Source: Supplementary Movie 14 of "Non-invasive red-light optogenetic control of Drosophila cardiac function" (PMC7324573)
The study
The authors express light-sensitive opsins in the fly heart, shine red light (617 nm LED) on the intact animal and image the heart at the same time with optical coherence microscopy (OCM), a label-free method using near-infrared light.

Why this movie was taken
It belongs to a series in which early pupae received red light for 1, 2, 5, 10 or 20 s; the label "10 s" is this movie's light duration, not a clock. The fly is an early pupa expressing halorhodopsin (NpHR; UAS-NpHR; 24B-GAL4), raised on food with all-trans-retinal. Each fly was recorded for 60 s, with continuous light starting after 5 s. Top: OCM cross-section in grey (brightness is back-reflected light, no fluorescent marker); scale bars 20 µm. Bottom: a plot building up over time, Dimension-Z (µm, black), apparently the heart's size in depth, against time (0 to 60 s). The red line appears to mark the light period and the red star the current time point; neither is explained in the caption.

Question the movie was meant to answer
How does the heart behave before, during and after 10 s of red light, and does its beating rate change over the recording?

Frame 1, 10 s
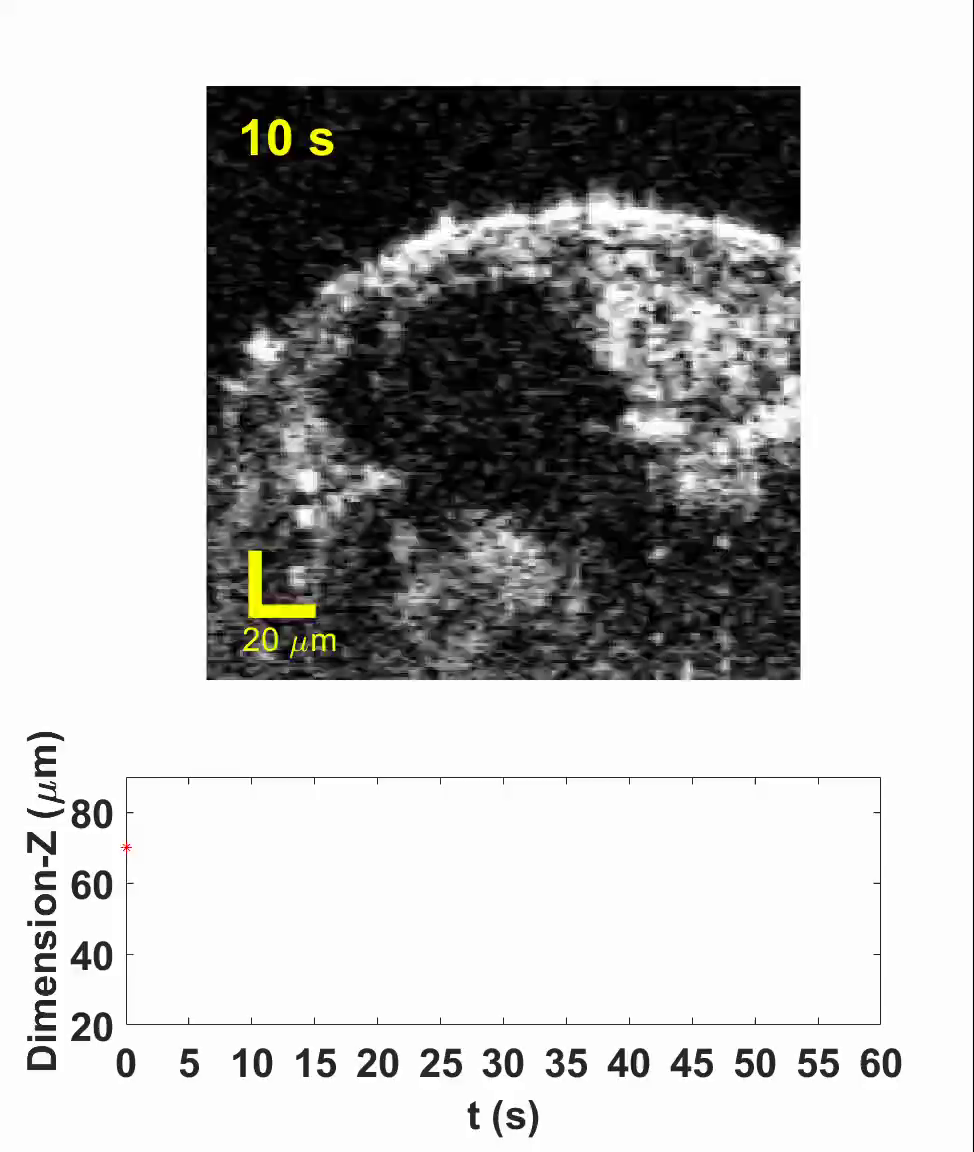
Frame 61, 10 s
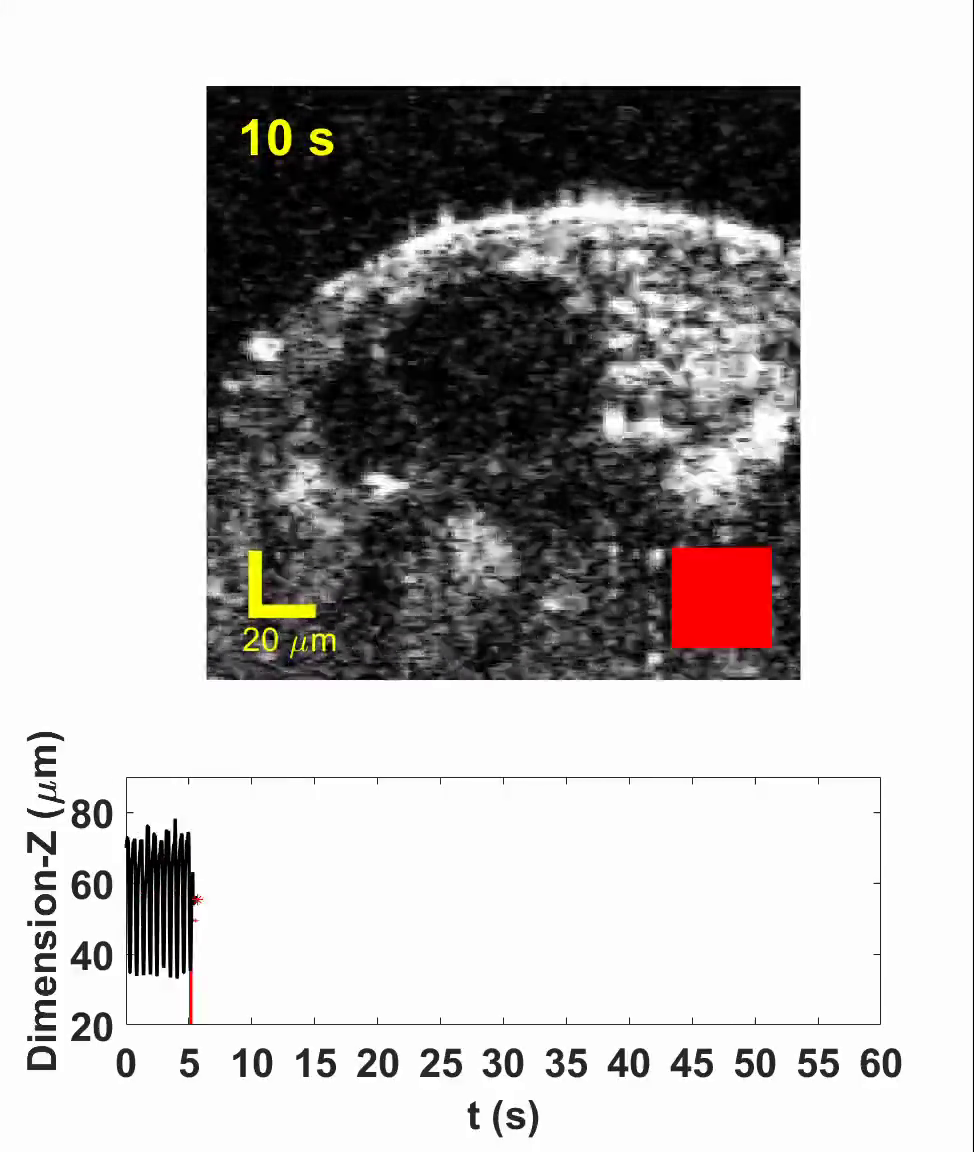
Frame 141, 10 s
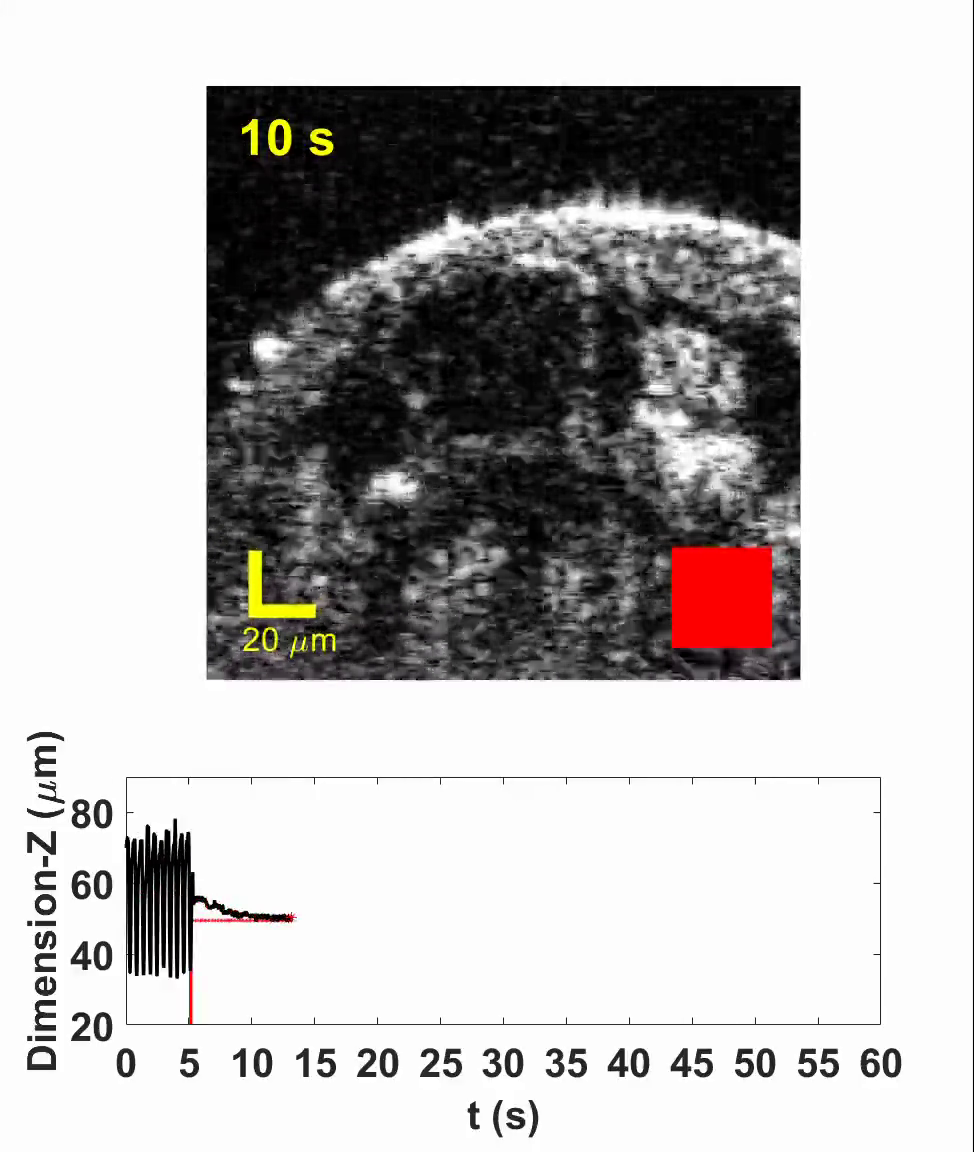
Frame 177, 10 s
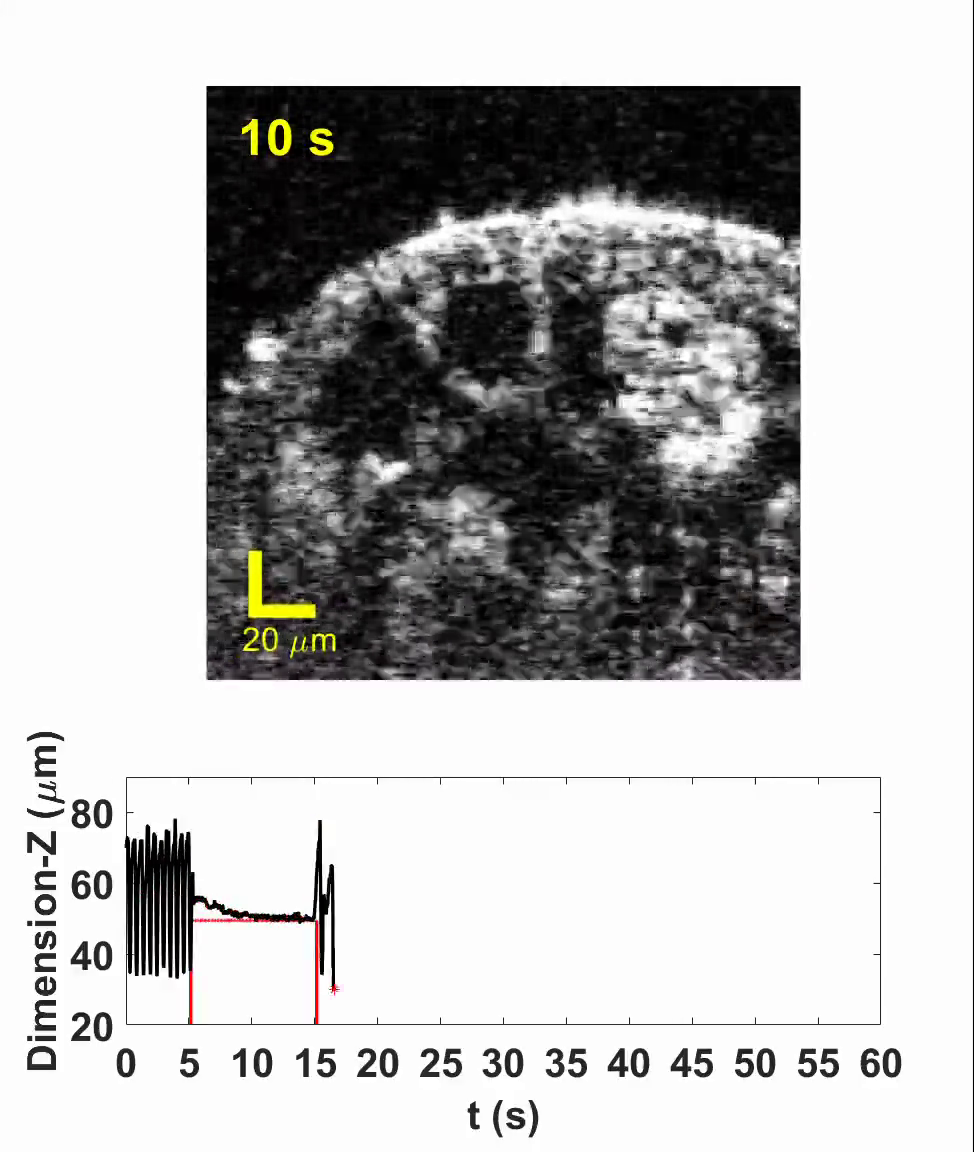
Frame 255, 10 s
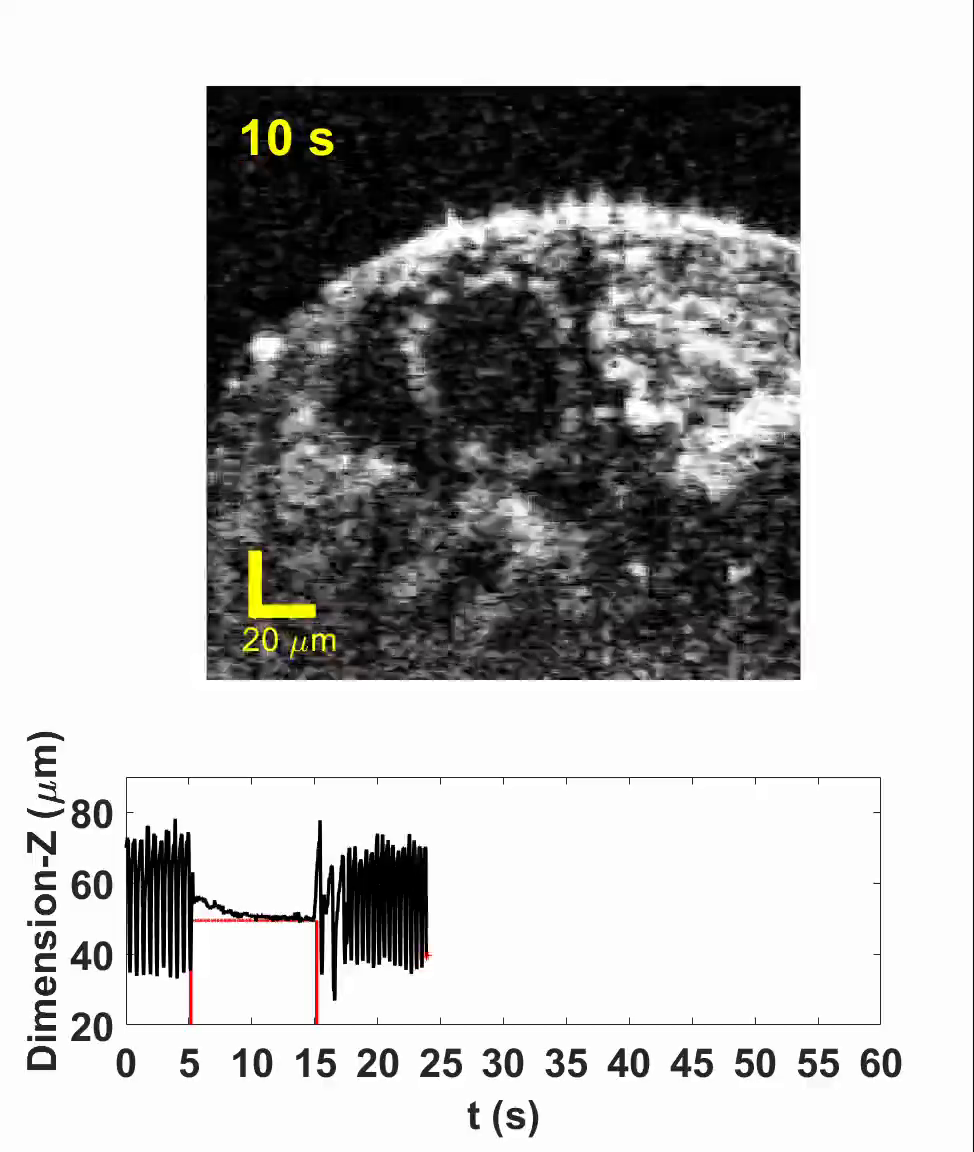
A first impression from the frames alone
The arrested heart restarts by swelling to its largest depth before it squeezes. Seen: the depth trace leaves the 50 µm plateau upward, not downward. It is already near 55 µm in a frame where the light marker is still shown (frame 162), reaches about 78 µm, and only then falls to about 34 µm. Established: relaxing cardiomyocytes cannot actively push their own wall outward, so an opening needs internal pressure, elastic recoil or an external pull. Inference: either a segment outside this section contracts first and pumps hemolymph into a still relaxed segment, or supporting muscles recover excitability and pull the wall open. The restart would then reveal where the first beat begins, or an active diastolic pull.

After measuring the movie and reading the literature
Stopped fly heart refills before its first squeeze
In two of three fly pupae examined, when the light that stops the heart goes off, the imaged slice of heart tube, which had partly emptied, usually refills to about its usual full size before it contracts; why it refills was not tested.

First, what could not be tested: no movie shows two sites of the heart, flow or calcium, so the cause of the swelling and the place of the first beat remain unknown. One supporting test failed: lumen specks are no commoner after light-off than during arrest (12 of 40 against 41 of 124 frames).

What is seen is solid. During red light the pupal heart does not stay wide open. In the 10 s movie its depth settles near 50 µm, between resting systole (about 34) and diastole (72.6-78.3). Around light-off it first moves outward, 50, 55, 67 and 78 µm at frames 159-165, and then squeezes to about 34. Independent contours show rounding at frame 161 and then true enlargement, from about 2100 to about 4000 µm2. Normal full size is regained, not exceeded.

The order recurs after 2, 5 and 20 s of light in apparently the same animal, although the 5 s and 20 s restarts stop short of the resting peak. In Movie 9, another pupa, 4 of 5 light-offs show it clearly: areas of 2898-3851 µm2 reach 4610-5022 µm2 about 0.1 s later, then the wall contracts. A third pupa, Movie 6, contracts at once. By animal the count is 2 of 3.

The likeliest cause is ordinary end-diastolic filling by fluid from an earlier-contracting region, made visible because arrest had partly emptied this section. A similar late step occurs in 5 of 7 resting beats before light in Movie 9, but in only 2 of 9 fast beats afterwards. The wall appears to unfold at four restarts, yet the change exceeds noise in only one. A pull by alary or body muscles remains open: the driver acts in body muscle too, and the widening is often sideways. Swelling starts before the light marker ends in the 10 s and 20 s movies, so no latency should be quoted from that series.

The paper already plots this without comment. Fig. 1e shows a rise before each of four contractions during pacing, and Fig. 5a shows the lower wall dropping at light-off; Fig. 1d, by contrast, restarts with a contraction. Its text speaks of a relaxed state and a rate overshoot. The nearest other paper opened, PMC6789470, stops larval hearts with the same driver and opsin; the passages read do not describe refilling. What remains is a modest description: optical arrest can leave the heart partly empty, and it then usually refills before it squeezes.

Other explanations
1. Alary or other muscles regain tone and pull the heart open (about 0.25). For: 24B-GAL4 with the same NpHR stock hyperpolarizes larval body-wall muscle as well (PMC6789470); widening in Movie 9 is often mainly lateral (second light-off 68 to 91 µm); cut alary muscles can let the chamber collapse (PMC10822924). Against: the swelling stops near the usual end-diastolic area, but a normal alary pull would do that too. Not excluded. 2. Refilling through ostia from a change in body-cavity pressure (about 0.15): untested; the surrounding fat body is displaced during arrest. 3. Rounding only: rejected for frames 163-165, fits frame 161. 4. Tracking or plane error (under 0.05): independent contours, fixed landmarks and repeats argue against. 5. Local elastic recoil alone (about 0.05): the relaxed wall sat at the smaller size for up to 20 s without recoiling.

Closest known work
PMC7324573 (source, opened): the same data; plots the swelling in Figs. 1e and 5a and in the movies, without naming it. PMC6789470 (opened passages): nearest other paper; same 24B-GAL4 and eNpHR stock in larvae, light hyperpolarizes heart and body-wall muscle and stops the heart; passages read do not describe lumen size at restart. PMC11925464 (opened passages): hemolymph enters the fly heart through ostia in diastole and leaves past a valve in systole; ordinary beats. PMC10822924 (opened passages): severed alary muscles can let the chamber collapse; possible role in inflow. PMC6121077, PMC2944847 and PMC7403774: abstracts only, wave-like or localized pumping in mosquito and embryonic mouse hearts. What is left as new is a description: after optical arrest a partly emptied section usually refills before contracting. No paper stating this was found in eight searches.

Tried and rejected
Speck count as a sign of inflow: no enrichment (12/40, 41/124, 24/100 frames at the strictest threshold), withdrawn. Wall unfolding: clear beyond 2 sd in only 1 of 5 light-offs, demoted. Extra end-diastolic step as a general feature of beats: 5 of 7 before light, 2 of 9 after pacing, narrowed. Swelling beyond normal size: rejected. Fat-body edge tracking: too noisy. Automatic plot peaks beside the red line (89.6, 99.7, 79.8): spurious. Latency from light-off in the 60 s series: not usable. Negative case for the method: Movie 6, area 10007 (plateau 9895 +/- 150) straight to 6384 and 5341 µm2.

